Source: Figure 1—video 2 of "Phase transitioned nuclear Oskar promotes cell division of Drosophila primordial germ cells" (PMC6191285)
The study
The authors examine the physical properties of germ granules, which are membraneless RNA-protein granules, in the Drosophila embryo and in cultured cells, and ask how these relate to germ cell function.

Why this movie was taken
It is a fluorescence loss in photobleaching (FLIP) experiment on a live early embryo (nuclear cycles 1 to 5, before nuclei reach the poles). The embryo expresses Osk:GFP, a GFP-tagged Oskar that marks cytoplasmic germ granules in the germ plasm at the posterior pole. One small square region (3 µm by 3 µm) in the middle of the germ plasm is bleached continuously with a 488 nm laser while the embryo is imaged; the first five images were taken before bleaching. Single panel, laser scanning confocal. Colours are not different markers: they are a pseudo-colour scale of GFP intensity (bar at right, 0 to 65535, black/blue low, red/white high). One image per second for about 4 min; the clock is printed in seconds. No scale bar is visible.

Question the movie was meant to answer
While one small region is bleached repeatedly, what happens over time to Osk:GFP fluorescence there and in the rest of the germ plasm?

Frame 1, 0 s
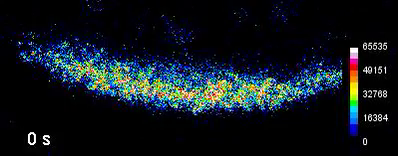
The embryo is holding its germ plasm as a cap at the posterior pole, in a cytoplasm still shared by all its nuclei. Osk:GFP marks the cap as a curved band beneath the cortex, densest along its middle and thinning toward the flanks and the interior. From other work, short Oskar made in the oocyte nucleates this material, recruiting Vasa and, with it, Tudor, Aubergine and mRNAs such as *nanos*, into granules without membranes. When nuclei reach the pole a few cycles later, the pole cells that bud off enclose these granules and take on germline fate.

With no membrane to retain it, Oskar might exchange between granules and surrounding cytoplasm, or stay locked in place. Continuous bleaching of one small square tests this: if Oskar leaves granules and diffuses, or whole granules travel, the rest of the cap should dim as molecules pass through the square; if neither happens, only the square should darken.

No bleaching has happened yet, and no part of the band shows a square gap. The uneven signal probably reflects clustered granules, but pixel noise prevents resolving single ones. Faint patches deeper inside could be yolk autofluorescence or a little Oskar away from the cap.

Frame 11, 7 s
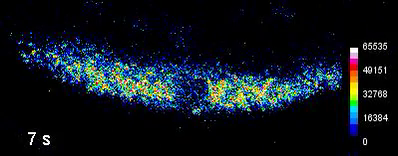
The laser is destroying GFP in the targeted granules faster than unbleached Oskar can replace it. The cap holds steady through 3 s, but by 5 s the square has faded and by 7 s it is almost dark. The dark patch reports lost fluorescence, not lost Oskar: the granules are probably still there, carrying bleached Osk:GFP.

The gap stays local. Dense germ plasm begins abruptly at one edge, the other edge is only slightly softer, and the flanks keep roughly their starting signal. A small freely diffusing protein in cytoplasm would typically cross 3 µm in about a second or less, which would refill the square and blur its borders. Most Oskar here is therefore probably held in granules that barely move on this timescale.

A few seconds cannot exclude slow release from granules or slow granule drift; either should dim the neighbouring germ plasm over the coming minutes.

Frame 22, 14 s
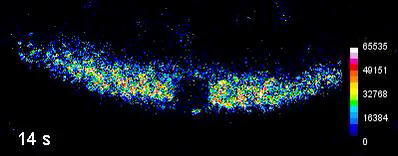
The last fluorescent Oskar in the square is being bleached without being replaced. The faint residue left at 7 s thins out over the next few seconds, and by 14 s the square is nearly empty. If granules were releasing and recapturing Oskar quickly, unbleached molecules from either side should hold the square at some intermediate brightness; instead it keeps falling toward background.

The softer edge I noted at 7 s has become straighter, so it probably reflected incomplete bleaching rather than Oskar spreading across it. Germ plasm beside both edges is still dense but has begun to dim: within 1 µm of the square it has lost roughly a quarter of its Osk:GFP, against a few per cent beyond 2 µm. The thin interior layer weakens too. A small bright cluster at the cortical side, probably a few granules, keeps its place while losing about half its remaining signal. Granules there seem to stay put while their GFP is destroyed, by stray laser light at the beam's margin or by slow exchange with the square.

The flanks show little loss yet, so any soluble pool that mixes through the cap is small.

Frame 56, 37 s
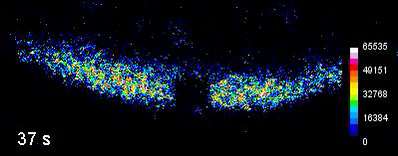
The germ plasm keeps most of its Oskar out of fast exchange, but the loss is now spreading beyond the square. The square has emptied to background and stays there, so any unbleached Oskar entering it is too little, or destroyed too quickly, to register. By 37 s the first micrometre of germ plasm on either side has lost about half of its starting Osk:GFP, and the next micrometre about a fifth, while material more than 4 µm away has lost only about a tenth. The coarse pattern of dense patches is preserved, with no granules visibly streaming into the gap.

The small cortical cluster fades in place until little is left at 37 s, and the thin layer on the interior side of the square drops to about a quarter of its first strength. A graded loss on all sides of the square could come from stray laser light, or from slow Oskar exchange between neighbouring granules and bleached ones.

The small loss far along the cap could be due to imaging alone. A large, rapidly exchanging Oskar pool looks unlikely, because that would dim the whole cap together.

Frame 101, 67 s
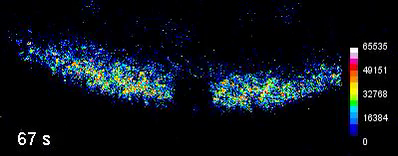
The germ plasm beside the square keeps losing Osk:GFP over this half minute, so a dimmed margin deepens and broadens while the rest of the cap changes little. By 67 s the first micrometre on each side is down to about a third of its starting signal and the next micrometre to about two thirds; beyond 4 µm nearly nine tenths remains. The square itself stays near background.

Granules wandering into the square could produce such a margin: diffusion at about 0.01 µm²/s would carry them roughly 1 µm in a minute. However, the dense patches beside the gap fade without losing their arrangement, so granules do not appear to be shuffling over that distance. Oskar leaving granules slowly and being recaptured nearby, or stray laser light, fits better.

The cap is not perfectly still. On one side its patches have moved together along the cortex, away from the gap, by up to about a quarter of a micrometre. This is a shared movement of the germ plasm, not a scattering of granules. A faint remnant of the cortical cluster still flickers in place, and the interior layer is almost gone.

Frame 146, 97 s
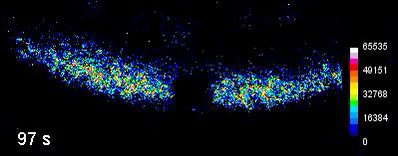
The germ plasm retains a dense core away from the square, but the margin continues to dim. By 97 s the first micrometre on each side holds about a quarter of its starting Osk:GFP and the next micrometre just over half; material 2 to 4 µm away is now also down by about a quarter, more than the cap farther out. The square stays near background.

Part of the gap's change comes from movement. The laser bleaches a fixed spot, and on one side the patches next to it have shifted about 0.2 µm away, with patches farther along that flank shifted about 0.4 µm; the opposite side has moved along the cortex by less than 0.1 µm. The cap is therefore stretching slightly rather than flowing through the square in one direction. Such a shift is too small to account for dimming 2 µm away. In other work on oocytes, long Oskar and cortical actin anchor germ plasm at the pole [PMC8064586], which could explain why neighbouring granules move together.

The remnant of the cortical cluster is down to a few flickering pixels. Slow Oskar exchange and stray laser light remain the main explanations for the graded loss.

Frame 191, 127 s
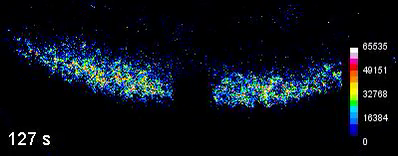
The germ plasm beyond the margin still keeps most of its Osk:GFP after two minutes of bleaching, but the cap as a whole has dimmed to roughly two thirds of its start outside the square. The loss is steeply graded: about a sixth remains in the first micrometre, under half in the next, about two thirds at 2 to 4 µm, and around four fifths or more farther out. Imaging alone should dim the cap evenly, so it cannot explain the gradient, although it may explain most of the distant loss.

Fast turnover fits poorly. If Oskar stayed in a granule for only tens of seconds and then spread freely, the far cap should have been drained along with the margin. Slow release with recapture by nearby granules would instead drain neighbours first, as seen here; stray light falling off with distance would look much the same.

The cortical cluster is gone and the layer interior to the square has reached background. The patches on one flank have moved further from the gap, now by about half a micrometre, and both sides have shifted slightly toward the interior, still keeping their arrangement.

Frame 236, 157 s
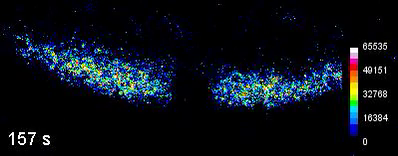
The germ plasm keeps losing Osk:GFP most strongly beside the square, after about two and a half minutes of bleaching. The first micrometre on each side falls to about an eighth of its start, the next to a little over a third, and the material at 2 to 4 µm to about six tenths, while the flanks lose little more. The dark gap therefore grows outward on both sides even though the laser spot is fixed.

Dense patches of Osk:GFP farther out persist through this half minute, and those beside the gap fade while remaining recognisable. The granules there are not dispersing, but they are not fixed either: on one side the patches have now moved together by about 0.3 to 0.6 µm, more with distance from the gap. Neighbouring granules probably share a common support, so they are carried together.

The gradient in the loss helps identify its cause. Dimming from imaging should be proportional throughout the cap, so the extra loss near the square comes from the bleaching itself, through slow Oskar release and recapture or through stray laser light. The movie alone does not separate these two.

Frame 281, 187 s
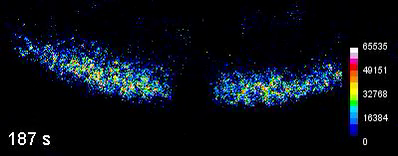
The germ plasm continues its graded loss over this half minute. Beside the square only about a tenth of the starting Osk:GFP remains within 1 µm, about a third at 1 to 2 µm and a little under six tenths at 2 to 4 µm, while the far flanks still hold more than four fifths. The margin is therefore still deepening and spreading slowly outward.

Dense patches on both sides keep their arrangement as single pixels flicker, so the granules do not appear to be wandering into the square. The patches farthest along one flank have been carried about 0.7 µm away from the gap since the start, and the cap has stretched slightly. In other work, cortical contractions drive cytoplasmic flow in these shared-cytoplasm embryos, most strongly in cycles 4 to 6 [PMC10645513]; a mild version could move the cap here, but no cortical marker shows it.

These observations concern Oskar moving between granules, or granules moving through the cap. They do not show that granules are solid inside: the square is wider than a granule, up to about 500 nm in other work [PMC4918342], so Oskar mixing within one granule would go undetected.

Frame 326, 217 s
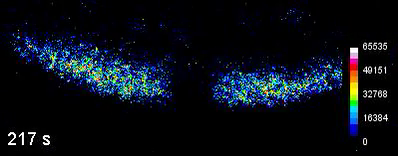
The germ plasm still holds much of its Oskar away from the square after about three and a half minutes, but the loss near it goes on. The first micrometre is down to less than a tenth of its starting Osk:GFP, the next to about three tenths, and the material at 2 to 4 µm to about half. The far flanks remain near their earlier level.

The longer wait puts a better limit on granule movement. Dense patches seen soon after bleaching began can still be matched now, once the slow shared shift of the cap is allowed for, so clusters have probably wandered less than about half a micrometre relative to their neighbours. Free diffusion of granules would then be slower than roughly 0.0003 µm²/s, too slow to drain germ plasm 2 µm from the square. If Oskar movement causes this loss, it is probably Oskar molecules leaving granules slowly, not the granules travelling.

This interval covers a good part of an early nuclear cycle, which typically lasts 8 to 10 minutes. Keeping granules in place probably helps hold germ plasm at the pole until nuclei arrive, even if their contents exchange slowly.

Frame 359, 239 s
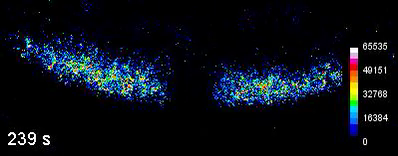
The germ plasm ends the recording with a dark gap wider than the bleached square and a graded loss on both sides. Only about a twentieth of the starting Osk:GFP remains within 1 µm of the square, under a third at 1 to 2 µm, about half at 2 to 4 µm and roughly two thirds or more beyond. The softer, farther edges in the last image belong to this long trend. The patches still match those seen early on, and the flank that had moved away from the gap has begun to slide back by about 0.1 µm.

New Oskar synthesis probably does not mask a loss. GFP usually takes many minutes to become fluorescent, and replacement would have to match any loss throughout the cap.

The movie therefore answers its question: fluorescence vanishes from the square within seconds, then drains slowly from the surrounding germ plasm, nearest material first. Granules keep their neighbours, and most Oskar does not mix quickly through the cap. Slow Oskar exchange between granules is a good candidate for the spreading loss, but stray light amounting to only about 1% of the dose in the square could mimic it.

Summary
The early Drosophila embryo stores Oskar in germ granules packed beneath the posterior cortex. In other work, these granules gather Vasa and *nanos* mRNA and later enter the pole cells. At 0 s, Osk:GFP forms a continuous cap. Bleaching starts after the first five images: the square has faded by 5 s, is almost dark by 7 s and nearly empty by 14 s, then stays at background. The granules there probably persist, carrying bleached GFP.

Loss then spreads from the square, nearest material first. Within 1 µm, Osk:GFP falls to roughly half by 37 s, a quarter by 97 s and a twentieth by the end; at 1 to 2 µm under a third remains, at 2 to 4 µm about half, and farther out two thirds or more. A cortical cluster beside the square fades by about 90 s and the thin interior layer by about 110 to 127 s. The zone with less than a tenth of its starting signal widens from about 3 µm at 37 s to nearly 5 µm.

Dense patches keep their arrangement throughout, so granules do not shuffle visibly. They do move together: one flank slides up to about 0.7 µm away from the gap, then starts back, and the cap shifts slightly inward.

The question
Osk:GFP fluorescence in the bleached square disappears within seconds and does not return; the rest of the germ plasm loses it slowly, in a gradient falling away from the square. The movie answers this clearly (0, 7, 14, 37, 97, 187 and 239 s). Outside the square the cap falls to roughly 55% of its start. In the companion movie labelled as bleached outside the embryo, the cap falls to about 70%, unevenly and with no dark gap, so imaging may explain much of the distant loss but not the gradient. A large, rapidly exchanging Oskar pool is unlikely.

It answers only partly whether Oskar exchanges slowly. In a companion FRAP movie, a spot bleached once recovers from about 20% to about 33% of its starting signal, relative to its surroundings, within a minute. Some slow exchange is therefore probable. Its share here remains unknown, because stray light of about 1% of the dose in the square could produce a similar gradient. Values are approximate, as the colour scale has only 16 steps and hides weak signal.

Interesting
1. Patches beside the gap fade in place. Oskar probably leaves granules slowly while the granules themselves stay with their neighbours. I am confident of the fading and the persistence, moderately confident of exchange. Repeating the experiment in fixed embryos would measure stray bleaching.

2. The cap stretches and slides as a sheet while patches keep their order. Granules may share a support, perhaps cortical actin, moved by the cortex. My confidence is high for the movement, low for its cause. Imaging a cortical marker, with and without actin disruption, could test it.

3. Faint patches persist interior to the cap, some near their starting positions. They could be Oskar outside the main germ plasm or yolk autofluorescence. My confidence is low because the signal is very weak. Imaging embryos without GFP would identify autofluorescence, and co-labelling Vasa would test whether these are germ granules.

